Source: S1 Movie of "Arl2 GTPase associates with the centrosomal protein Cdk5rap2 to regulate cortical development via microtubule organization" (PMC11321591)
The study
The authors use shRNA knockdown and overexpression, in cultured mouse neural progenitor cells (mNPCs) and in embryonic mouse brain, to test what Arl2 does in the developing cortex.

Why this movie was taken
It is the control half of a pair made to follow mNPC proliferation in culture; the other movie shows Arl2 knockdown. The primary mNPCs come from E14 mouse cortex and carry a scrambled control shRNA (shCtrl), delivered by a lentivirus that also encodes GFP. An Incucyte automated live-imaging system filmed them for 4 days, according to the caption. The frames are a single greyscale panel of a wide field, with no fluorescence colour visible. The clock at lower right reads days, hours and minutes: 1d 8h 0m in the first usable frame and 4d 0h 0m in the last. Some frames in the file are repeats. Scale bar 1.10 mm; the printed field is 4.34 x 3.25 mm.

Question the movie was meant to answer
How does the population of control cells change, if at all, over the days of culture, as a baseline for comparison with knockdown cells?

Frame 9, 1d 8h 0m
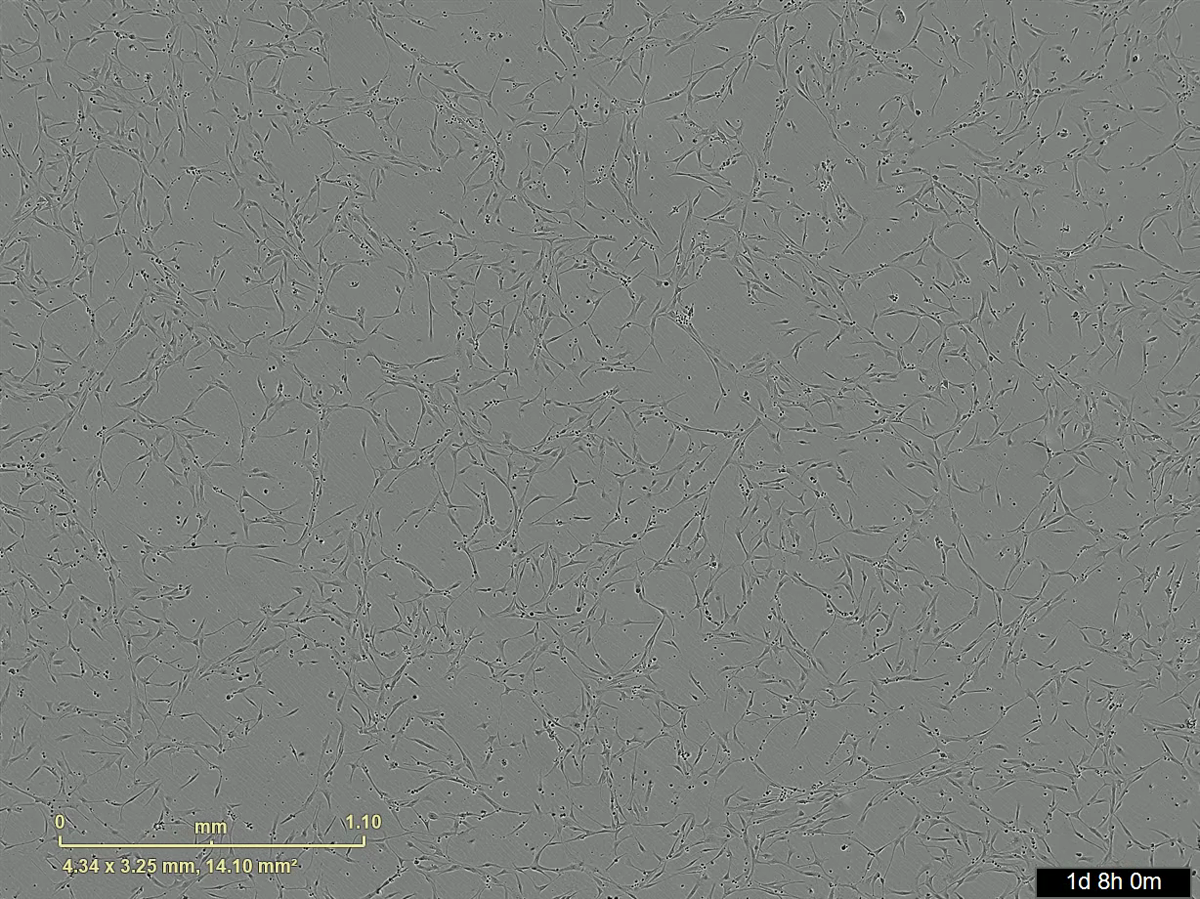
These are neural progenitors from E14 mouse cortex, the cells that in the embryo divide at the ventricle to renew themselves and supply neurons. In adherent culture, progenitors like these typically take a bipolar, radial glia-like shape, crawl along their processes, and round up to divide when mitogens are present. Each division needs microtubules for the spindle, and the processes rely on them too. Arl2 is known from other work to act with tubulin-folding cofactors, so losing it could plausibly impair both. These cells carry a scrambled shRNA, so they should show how the population behaves with Arl2 intact; GFP is not shown, so the frame cannot tell which cells were transduced.

At 1 day 8 hours the progenitors are attached and spread but well below confluence. Most are slender spindles with one or two tapering processes, and a few have three or more. Many touch end to end or lie side by side, forming a loose network of strands around open substrate, so they have room to divide and migrate. Small round bodies, single or in clusters, are scattered among them; some may be mitotic cells, but many are probably dead or poorly attached cells, and one still phase image cannot separate these. Growth has to be judged from later frames.

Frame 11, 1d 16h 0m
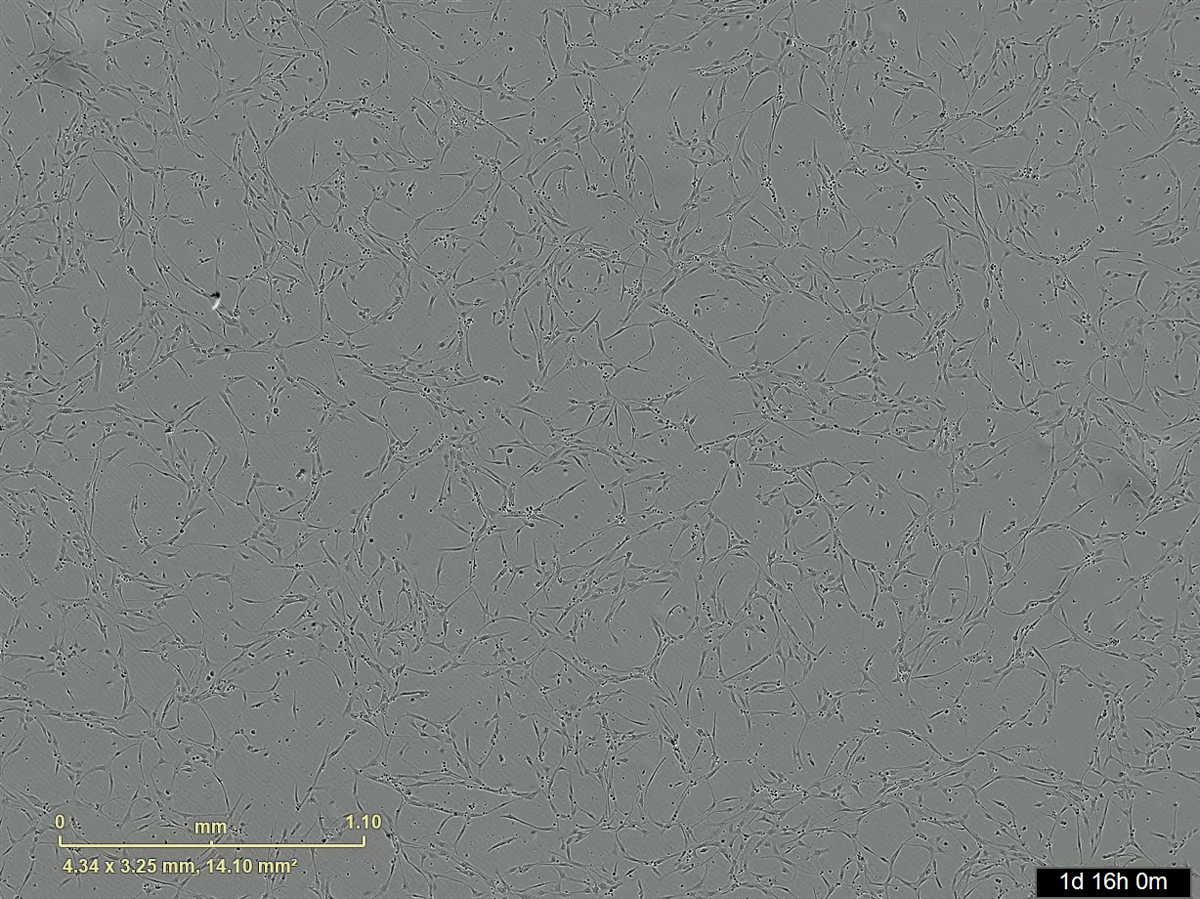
Over these eight hours the progenitors mainly move and rearrange, with no clear increase in number. The strands have been redrawn: some gaps have closed, others have opened, and more cells now lie in chains that curve around rounded patches of bare substrate. The cells remain slender and mostly bipolar, so they have kept their progenitor-like shape while migrating. Crawling cells probably stick to neighbours they meet and follow their processes, which would gather them into strands without any division.

Slow growth could still be hidden here. Mid-neurogenesis cortical progenitors in the embryo take roughly 15 to 18 hours per cycle, so eight hours is only about half a cycle, and some death would offset births. The small round bodies persist, singly and along the strands, but with images hours apart a mitotic cell, which rounds up for about an hour or less, cannot be followed to its daughters.

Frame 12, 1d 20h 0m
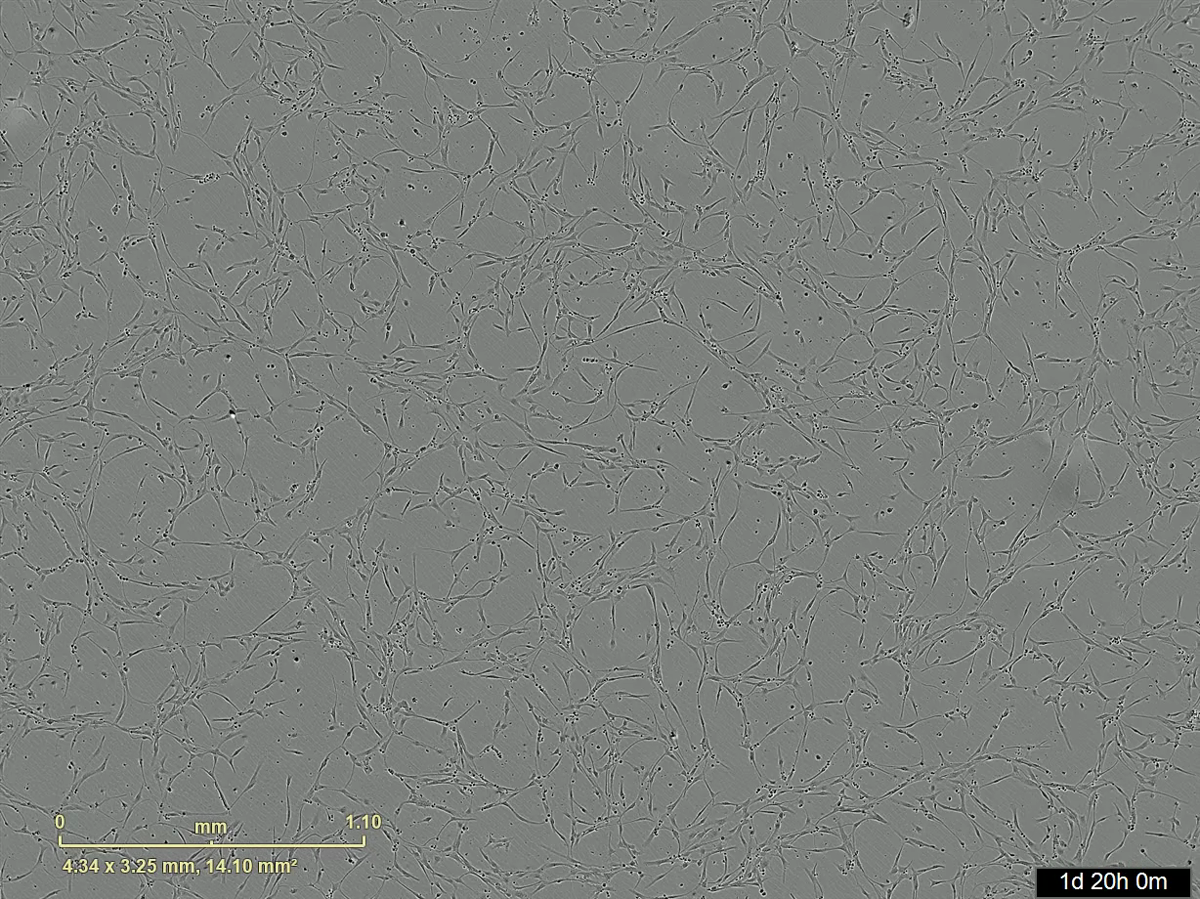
The progenitors keep migrating and reworking their network, still with no convincing rise in number. In four hours many spindle cells have shifted so far that they can no longer be matched one to one. Some now lie singly in patches that were bare, while other gaps remain open or have been redrawn by new strands. This fast turnover suggests that contacts within the strands are loose and brief: a cell probably extends a leading process, grips the substrate or a neighbour, and pulls its body after it, later letting go.

At least one tight cluster of small round bodies appears to stay in place while the spindle cells around it rearrange. Four hours is longer than a normal mitosis, so that cluster is more likely dead or stuck cells than dividing ones, though this need not hold for every round body. Some divisions may be occurring, but too few or too recent to stand out against movement and death.

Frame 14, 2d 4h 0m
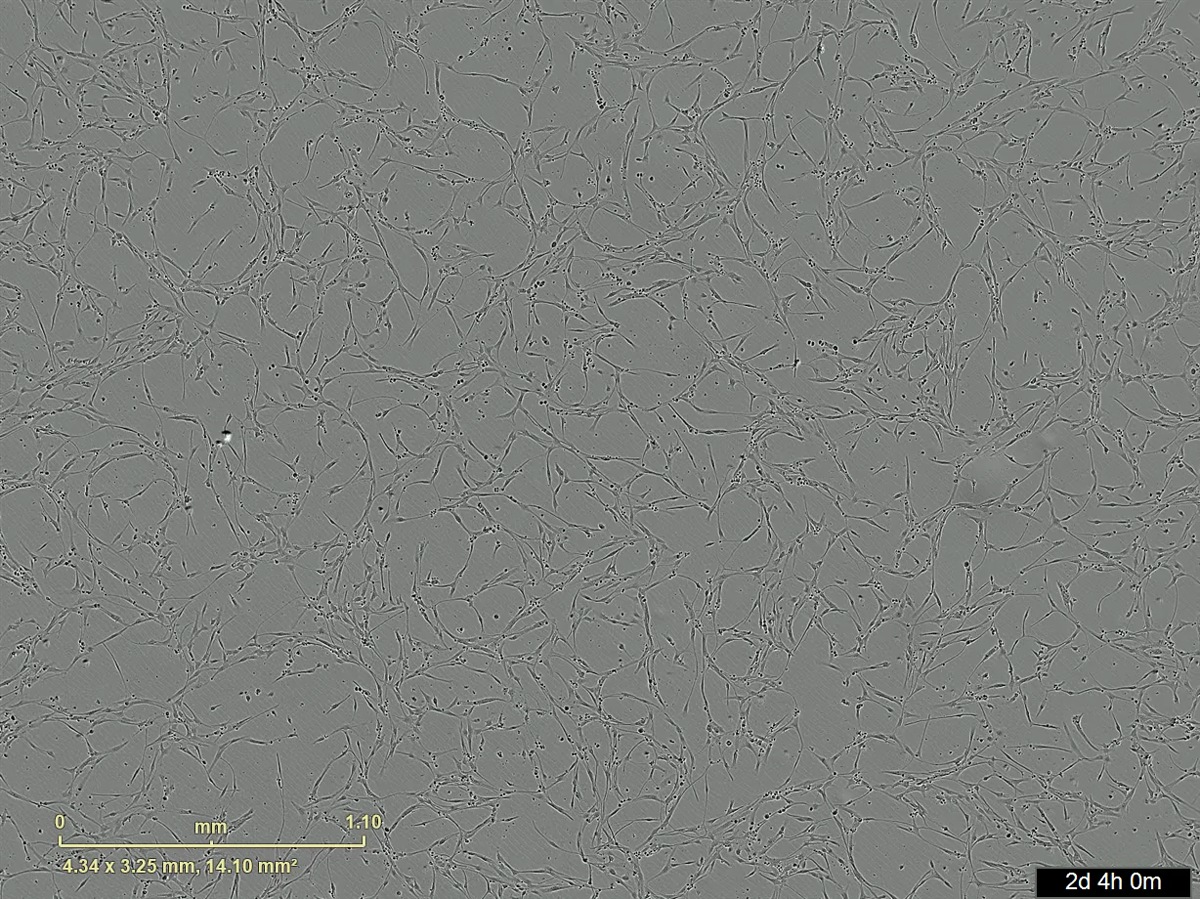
The progenitors are still reorganising, and their strands now link into longer, more continuous cables around rounded bare patches. Cells within the cables lie more nearly parallel, overlapping along their processes, as expected if a crawling cell uses its neighbours as tracks. Other cells still cross the gaps singly, so they have not settled into fixed positions.

The population is also growing slowly. Gathering into cables would by itself bare more substrate, yet the cells have covered slightly more of it than in the first frame, and a rough count of cell bodies is up too, perhaps by about a fifth, though methods differ. Twenty hours have passed, longer than a typical cycle in the E14.5 mouse cortex (about 17 hours; PMC9239684), and the cells have not doubled. Probably the cycle is longer in culture, only some cells are dividing, or death is cancelling part of the births. Round bodies remain common along the strands, and a new row of dark ones beside one strand looks more like dying cells or fragments than mitoses, though phase contrast alone cannot prove it.

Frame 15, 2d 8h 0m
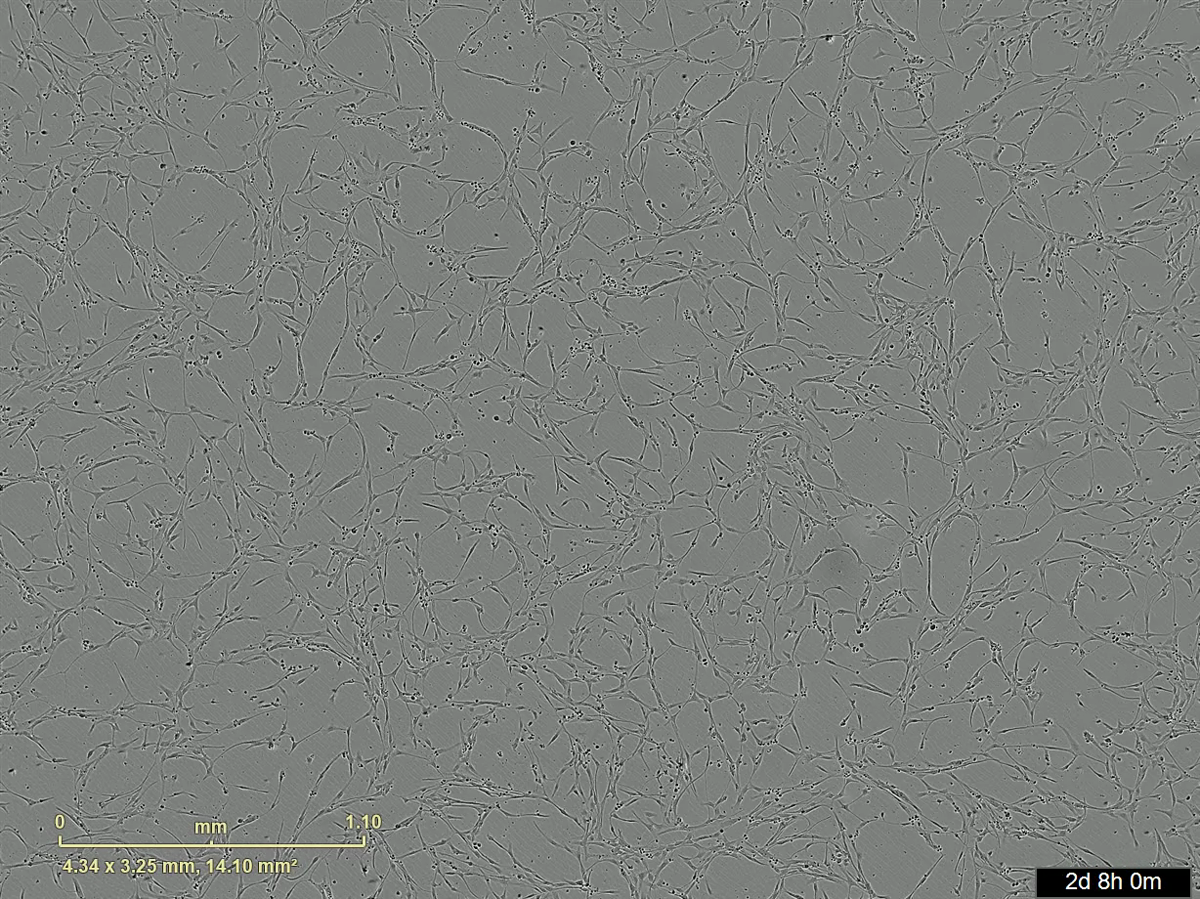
The progenitors keep the general layout of their network while individual cells move through it, suggesting that the cables outlast the contacts of any one cell. A tightly curved bundle and the oblique strand beside it are still recognisable after four hours, although the cells along them have changed position. Elsewhere the cells have extended one strand into a large closed loop around bare substrate, and spindle cells have entered another patch that was open. Probably the crowded processes offer a preferred track, so new arrivals replace those that leave.

The slow gain in number continues: a rough count of cell bodies rises by about a twentieth in these four hours, in most parts of the field, so births probably outnumber losses slightly. With 24 hours now elapsed the population is still well short of doubled. Round bodies gather along the cables, where either mitotic or dead cells could lie. The row of dark bodies noted last time is no longer in place; a similar string lies nearby, so it may be loosely attached debris that was moved, but its identity is uncertain.

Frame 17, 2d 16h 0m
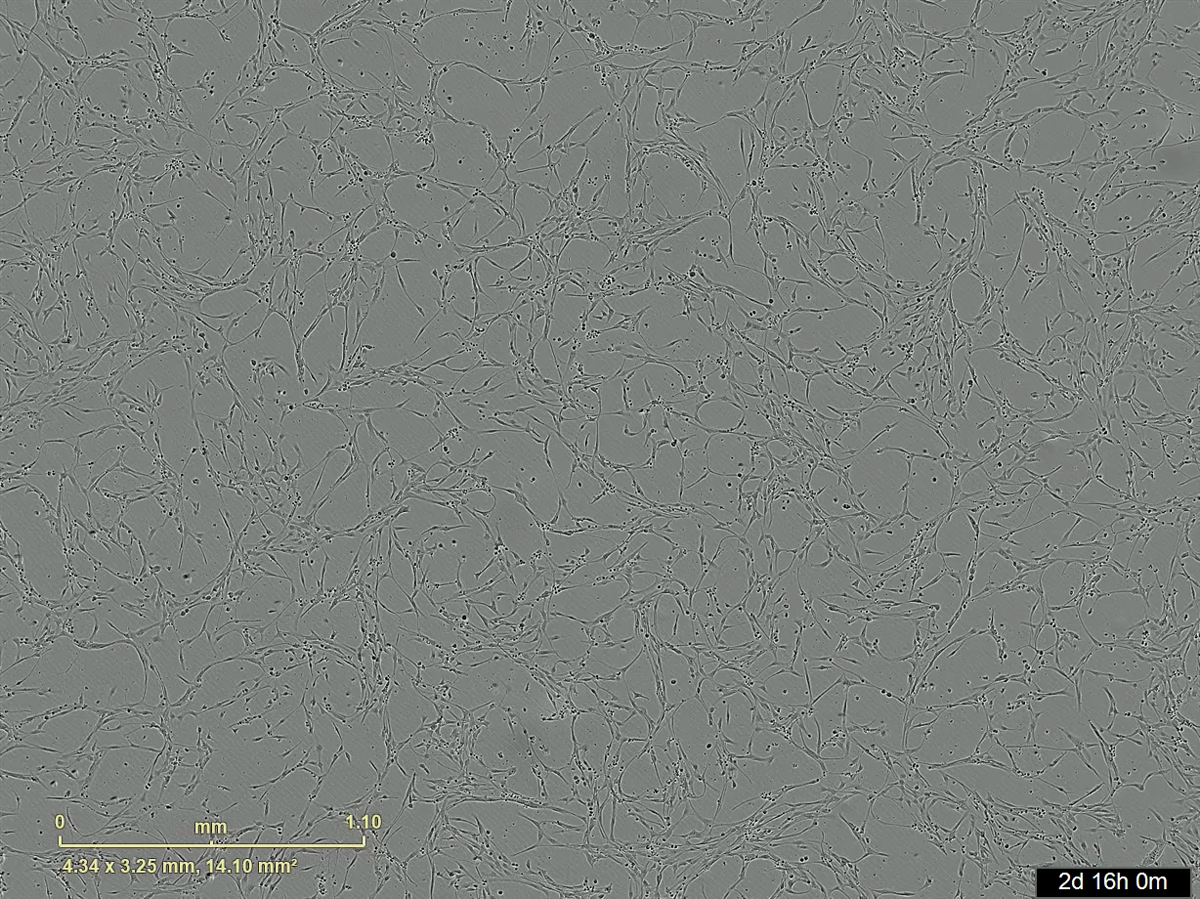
The progenitors are dismantling some cables while building others, so the network turns over as well as the cells within it. The tightly curved bundle that persisted last time was still recognisable four hours into this interval, but its cells have since opened out into oblique, roughly parallel strands. This limits my earlier reading: a cable can outlast individual contacts, but apparently only for hours. Nearby, cells have lined up side by side into new bundles several cells wide, and spindle cells now cross a broad patch that was nearly bare. Probably adhesion between neighbours is strong enough to align them but weak enough to let them leave.

The network is fuller, and the gain is now clear: cell bodies increase by roughly a tenth in these eight hours, in separate parts of the field, while bare ground shrinks. A matched Arl2-knockdown culture shows no such rise over the same hours, so an imaging drift common to both wells is an unlikely cause. After 32 hours the increase since the first frame is still short of a doubling. Round bodies have also become somewhat more numerous along strands and in gaps, so continuing death could be masking part of the division.

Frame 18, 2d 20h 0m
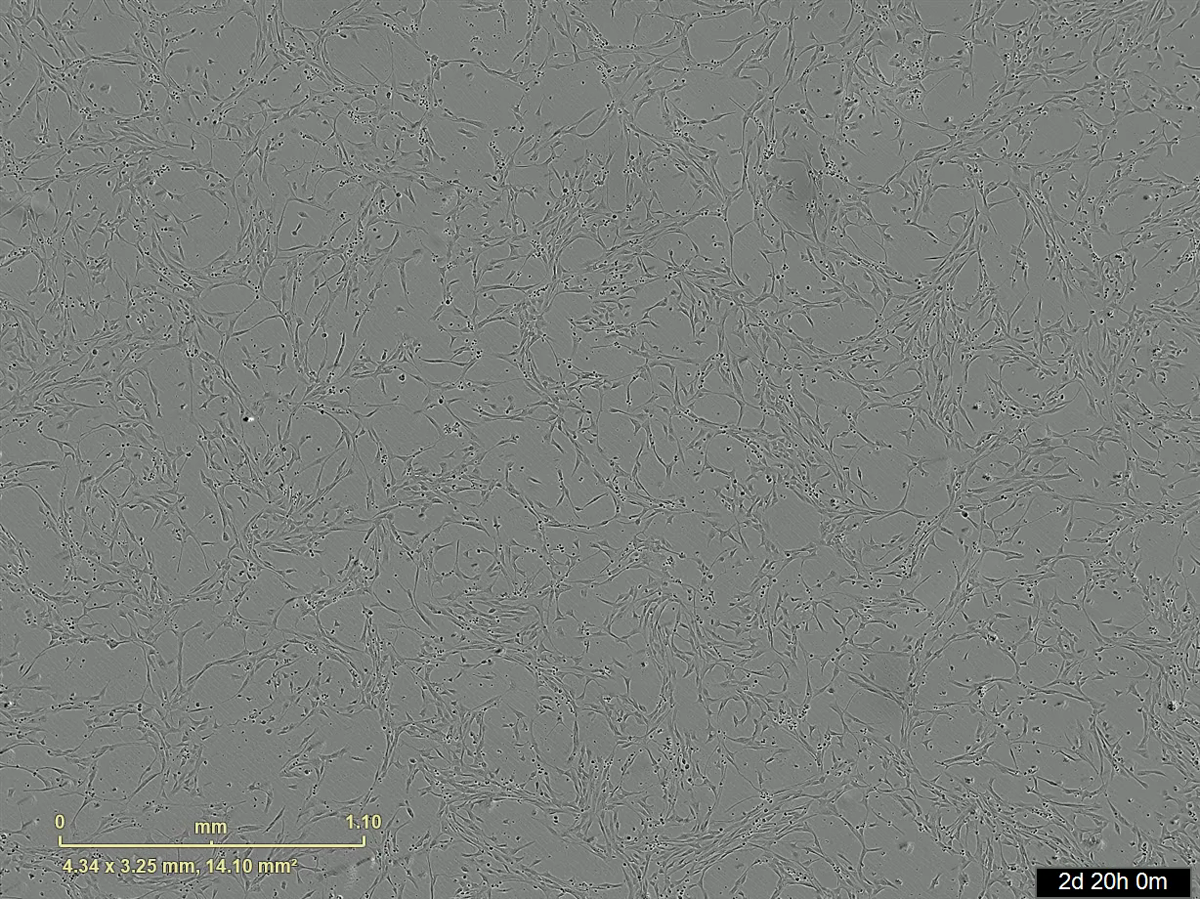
The progenitors have loosened their tight cables into broader, flatter bands, a more abrupt change of state than the steady reshuffling before it. Many cells now look wider and shorter, some triangular with several short processes, and they lie side by side with small gaps instead of drawn into thin cords. The small ring of cells beside a central bundle has opened, while the bundle itself has fanned out into a wide band of roughly parallel cells. Probably the cells have strengthened their grip on the substrate relative to their pull on one another.

The matched Arl2-knockdown culture pales and its cells shorten at this same time point, and both cultures did the same around 1d 4h, about 40 hours earlier. A cause common to both wells is therefore likely, and neither crowding nor Arl2 can be the trigger. Fresh medium or another handling step is a good guess, though none is documented, and a focus change could add to the softer outlines. Growth cannot be judged well from these paler cells: they cover a little more ground, but flatter cells do that without dividing. Round bodies persist among the cells, still of mixed or uncertain identity.

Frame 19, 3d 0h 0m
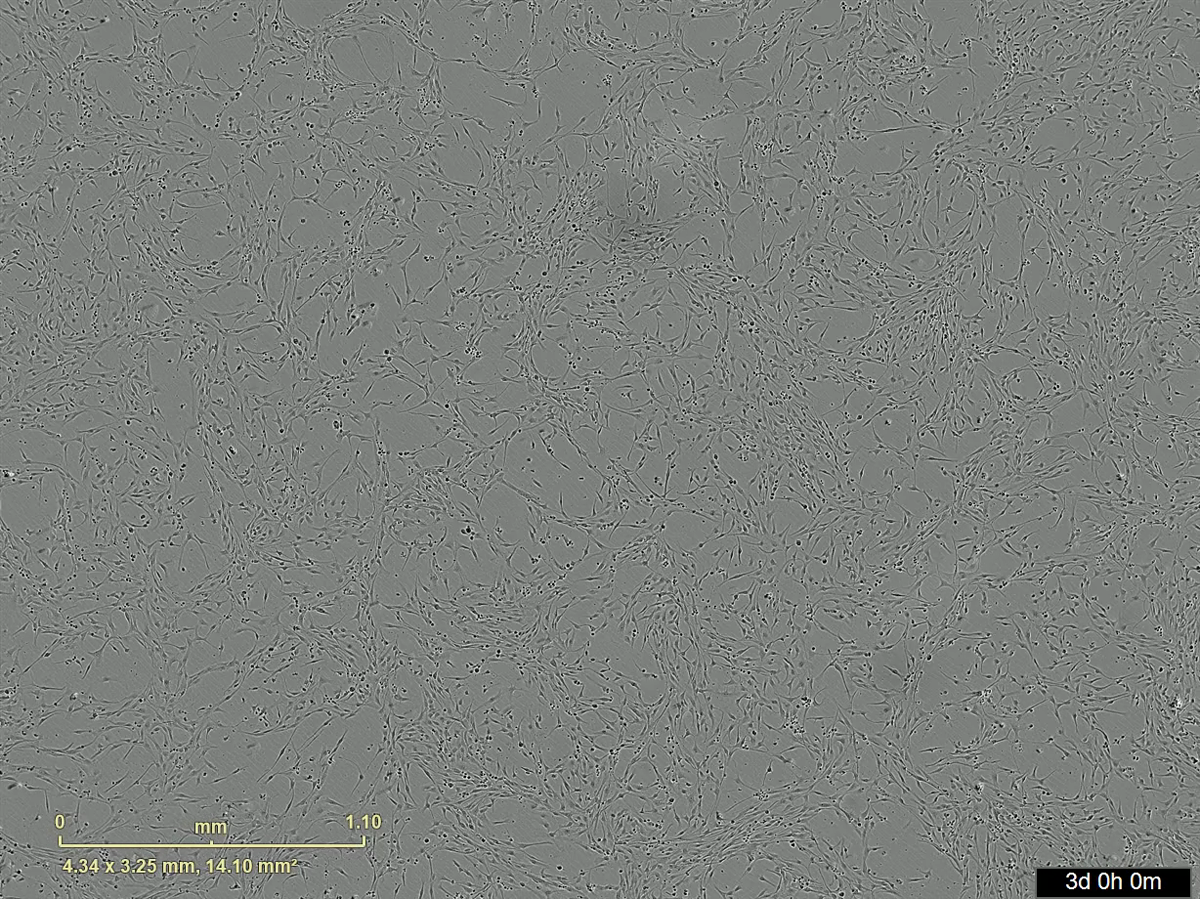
The progenitors now show their clearest step of net growth so far. Cells are more numerous both in the bands and in the spaces between them, in every part of the field, and several open patches have shrunk as single cells occupied them. Compared with 2d 16h, before the cells paled, a rough count of cell bodies is up by about a quarter or more. The matched knockdown culture shows no comparable gain over those eight hours, so real births probably contribute, but part of the jump since the last frame is only recovery of contrast.

Many cells are also shorter, with compact bodies and fine processes. Recent division would produce small cells, and a partly synchronised group could have divided after the stimulus that flattened them. However, large dark round cells are about as common as at 2d 16h, so there is no clear excess of possible mitoses, and no division can be followed. Undivided cells drawing in their processes would look much the same, and being easier to tell apart they would inflate the count. I would therefore trust the direction of this step more than its size.

